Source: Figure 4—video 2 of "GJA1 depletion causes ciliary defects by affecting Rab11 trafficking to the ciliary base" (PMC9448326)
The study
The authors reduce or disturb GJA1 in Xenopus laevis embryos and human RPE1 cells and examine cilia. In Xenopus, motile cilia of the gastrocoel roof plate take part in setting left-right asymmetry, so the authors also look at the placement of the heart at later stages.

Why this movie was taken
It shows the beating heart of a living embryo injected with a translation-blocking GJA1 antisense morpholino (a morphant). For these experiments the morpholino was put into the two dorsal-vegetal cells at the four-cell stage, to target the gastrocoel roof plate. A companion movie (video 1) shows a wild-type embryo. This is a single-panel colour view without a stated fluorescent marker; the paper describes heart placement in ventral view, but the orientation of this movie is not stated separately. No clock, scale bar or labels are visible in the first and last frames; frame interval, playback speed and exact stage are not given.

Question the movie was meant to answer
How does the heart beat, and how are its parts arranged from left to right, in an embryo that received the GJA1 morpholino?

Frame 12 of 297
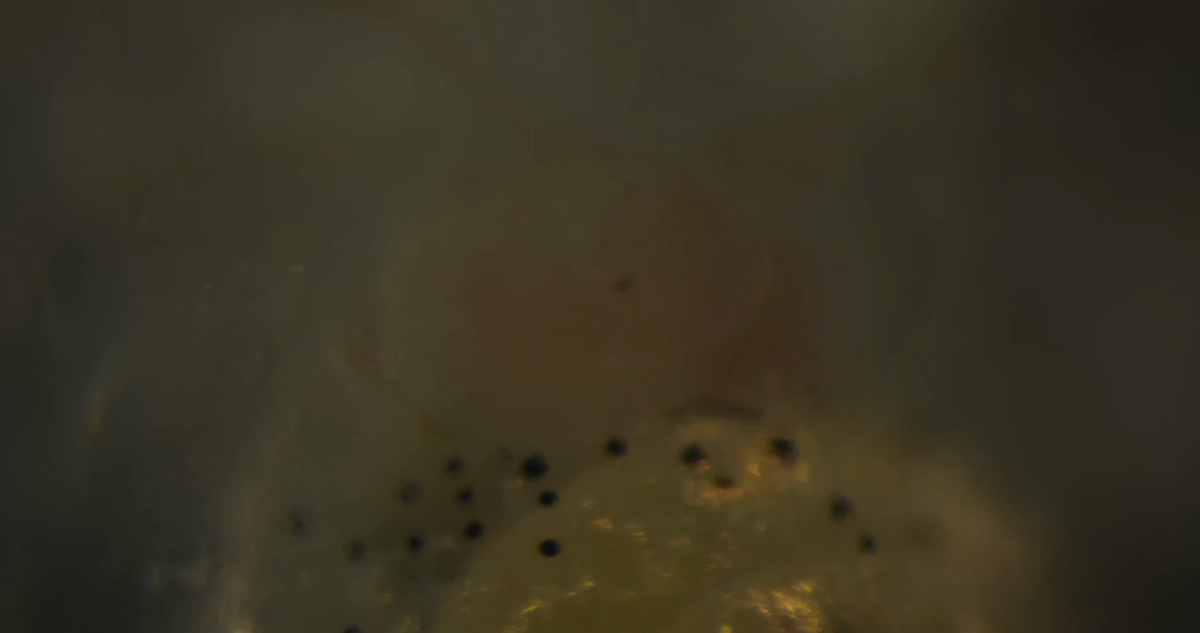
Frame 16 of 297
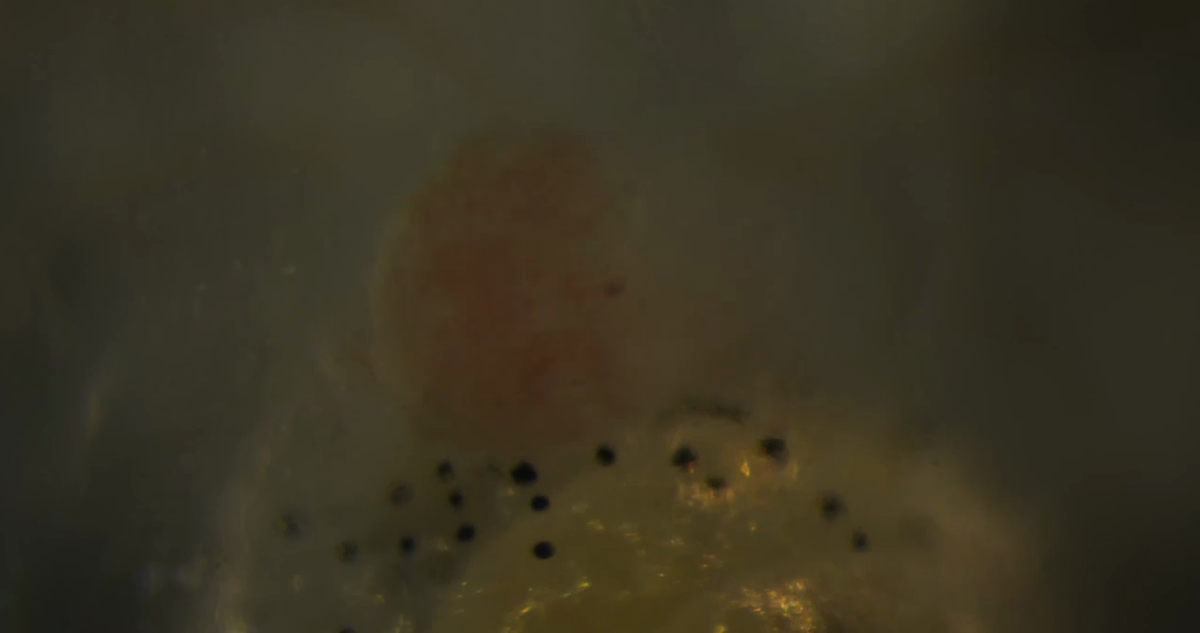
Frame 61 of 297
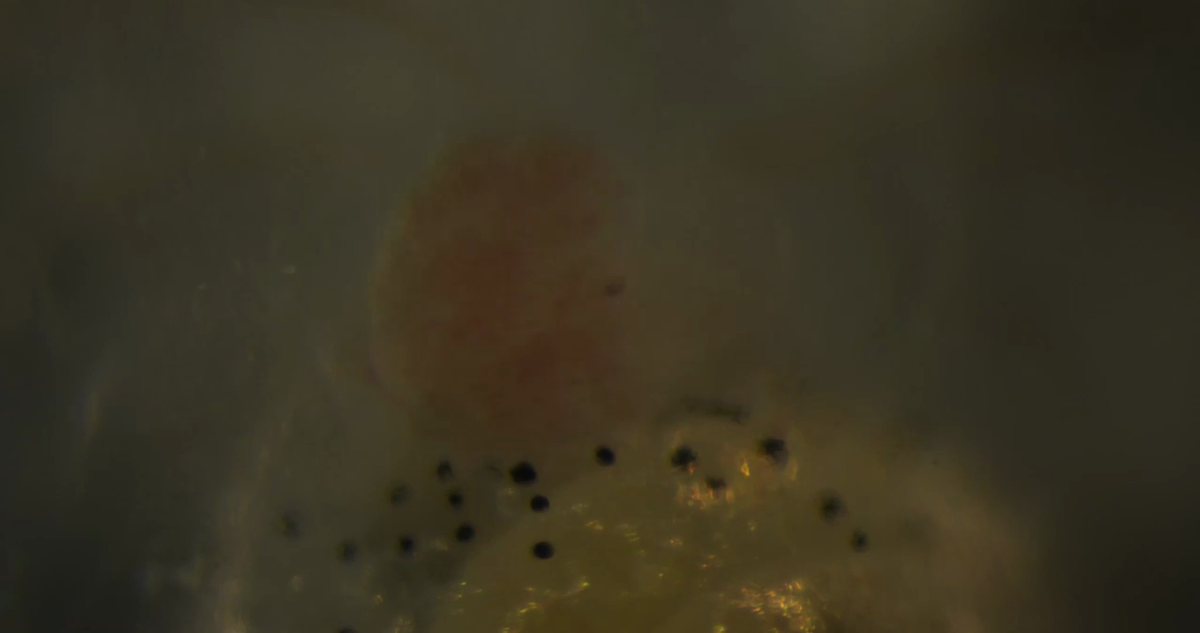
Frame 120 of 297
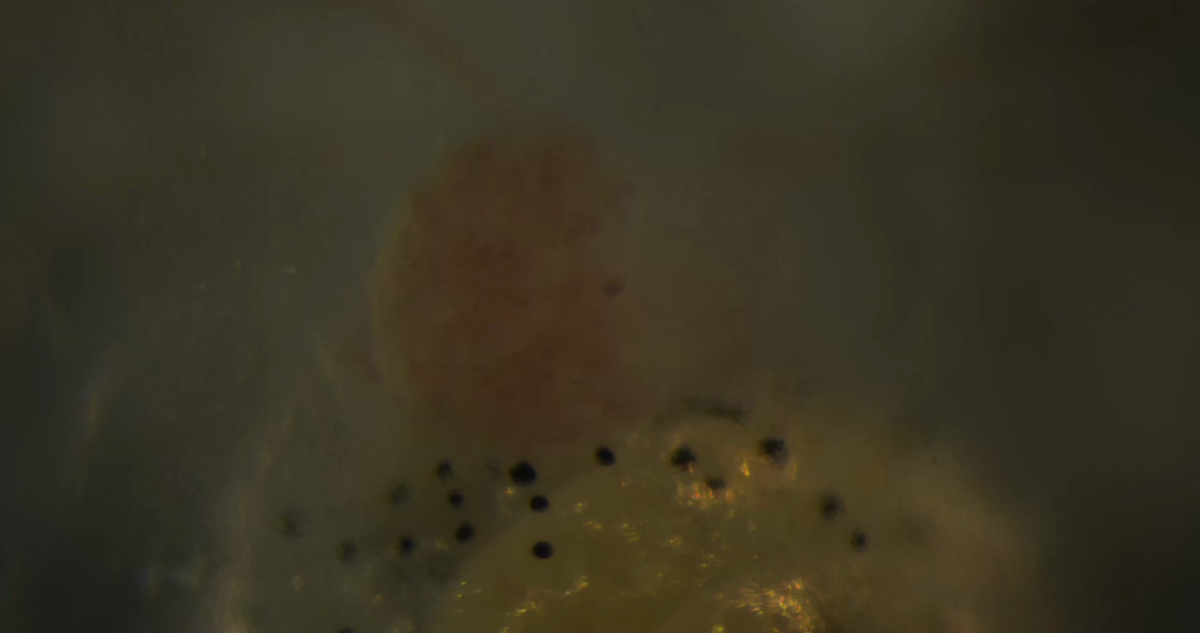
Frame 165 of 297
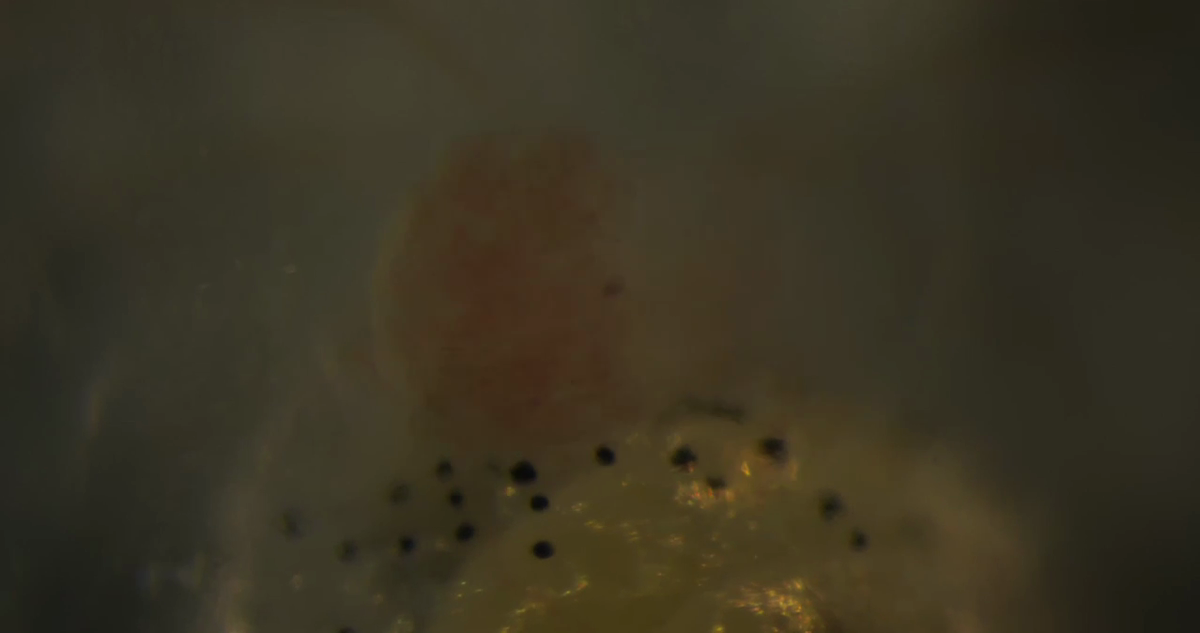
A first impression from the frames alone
The heart beats slightly faster than one beat per five images, so the movie slowly scans through the beat. Seen: images at the same step of successive beats change progressively. The refilling ventricle is about a quarter full at frame 12, fuller at 59 and 118, fuller again at 177 and 194, and nearly full at 253 and 268. The early-ejection images also move later: the ventricle is almost full at 4 and 34 but visibly emptier at 169, 185 and 244. Inference: filling and ejection steps both shift later in phase, so a period a little under five images is simpler than a weakening heart or a lengthening diastole. The widening dark blocks late in the kymograph fit the same drift. The notes said five images per beat were too few for timing. Sorting all images by phase should recover a much finer average beat, including relative ejection and filling times. The drift also shows a very stable pacemaker over nearly 20 beats.

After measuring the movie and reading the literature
A steady tadpole heartbeat nearly matches the camera
In one movie of a beating tadpole heart the ventricle seems to refill more and more as the movie goes on, but this is because the very regular heart beats about 0.8% faster than once per five camera images, so each beat is caught slightly later in its cycle.

Two things could not be tested: the camera clock is unknown, and the recovered beat has gaps, so joining its parts assumes a smooth curve. Everything below concerns one morphant embryo and about 20 beats.

The movie shows a reversed tadpole heart: ventricle at image left, and at image right a compartment where Figure 4C labels the truncus arteriosus. As one pales the other reddens. The first reader noticed that images at the same step of successive beats change slowly, and proposed that the beat is slightly shorter than five images. This is supported.

The file holds 99 real images, mostly shown three times, with a false step at frame 251 and one image held for four frames. The wild-type file has both faults at the same frames. In 19 of 19 beats redness at the refilling step follows a rise from about 25% to 88% of the ventricle's range, while ejection images become emptier. The fullest and emptiest images hardly change.

One period of 4.96 images folds both compartments (R2 0.994-0.998, against 0.90 for exactly five), and 4 of 4 heart sub-regions agree. Ejection and filling drift at the same rate (0.0077 and 0.0080 cycle per beat). The same test clearly detects a synthetic movie in which only filling drifts, and a synthetic weakening heart does not produce this period. Half the beats predict the other half (R2 0.98-0.995).

Several results temper this. A very flexible curve with a period of 5.008 fits nearly as well, though it loses clearly once smoothness counts. The period may lengthen by 0.4%, and amplitude may fall by a borderline 0.2% per beat. Raw falling and rising crossings differ, but a simulated regular beat shows the same bias. The movie does not scan the whole beat: drift totals about three-quarters of one image. Part of the kymograph's late widening may be the four-frame hold (inference).

The wild-type movie is also regular, at 5.29 images per beat in both halves; that is not near a whole number, so no slow drift is expected. With one embryo each, the 6-7% difference says nothing about GJA1.

Regular rhythm relative to the camera is seen; a stable pacemaker is inferred. The paper uses the videos only for reversed looping. Sorting images by phase is established (PMC6340645). This is an ordinary sampling effect, correctly read: useful for reanalysis, small as biology.

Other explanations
1. Weakening ventricle as the cause: about 1%. Extremes persist, synthetic weakening does not give the shift, residual amplitude fall is borderline and small.
2. Changing diastole: about 2%. Ejection and filling drift alike and the test has a positive control. Raw level crossings do differ (4.968 falling, 4.948 rising), but a simulated regular beat gives the same bias (4.966, 4.949).
3. Period slightly above five: about 2%. Nearly equal in the most flexible Fourier fits, clearly worse under smoothness; not excluded without the smoothness assumption.
4. File-timing artefact: the single 4-frame hold is real and fitting by frame time worsens the fold (V 0.991 against 0.998), but drift is present before it. It may add to the late widening of the kymograph blocks (inference).
5. Higher alias (0.80 or 1.20 beats per image): not excluded by pixels. If images were 10 per second (inference from 3-frame holds and an assumed 30 fps) it would need about 480-720 beats per minute, implausible for a tadpole.

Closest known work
Nearest opened: PMC6340645, which recovers cardiac phase from ordinary ultrasound video and rebuilds one beat at higher time resolution; it reports that the method begins to break down beyond about 5 frames per cycle. Same principle; differs in organism (mouse) and modality. What is left as new is only its use on this one Xenopus movie.
PMC11406323 (opened): Xenopus laevis tadpole heart rate counted by eye, daily changes of 1-2 bpm; no within-beat timing in the passages read.
PMC4990356 (opened): Xenopus morphant heart movies at 20 fps and 300 ms per frame; no phase folding in the passages read.
PMC7720908 (not opened, abstract opening only): temporal aliasing in microscopy; different approach.
PMC6858381 (not opened, abstract opening only): phase-locked zebrafish heart imaging; prospective rather than retrospective.

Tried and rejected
Exact period of five; period above five; separate drift rates per step; difference between falling and rising crossings (interpolation bias); weakening and filling-only synthetic movies; frame time in place of image order (worse); frame 251 as a real image. Morphant faster than wild type (4.96 against 5.29 images, 6-7%): seen, but 1 embryo each with unknown stage, temperature and camera settings, so not claimed. Automatic image detection first failed on the wild type (6 images) and was redone on a heart region (100, one false).

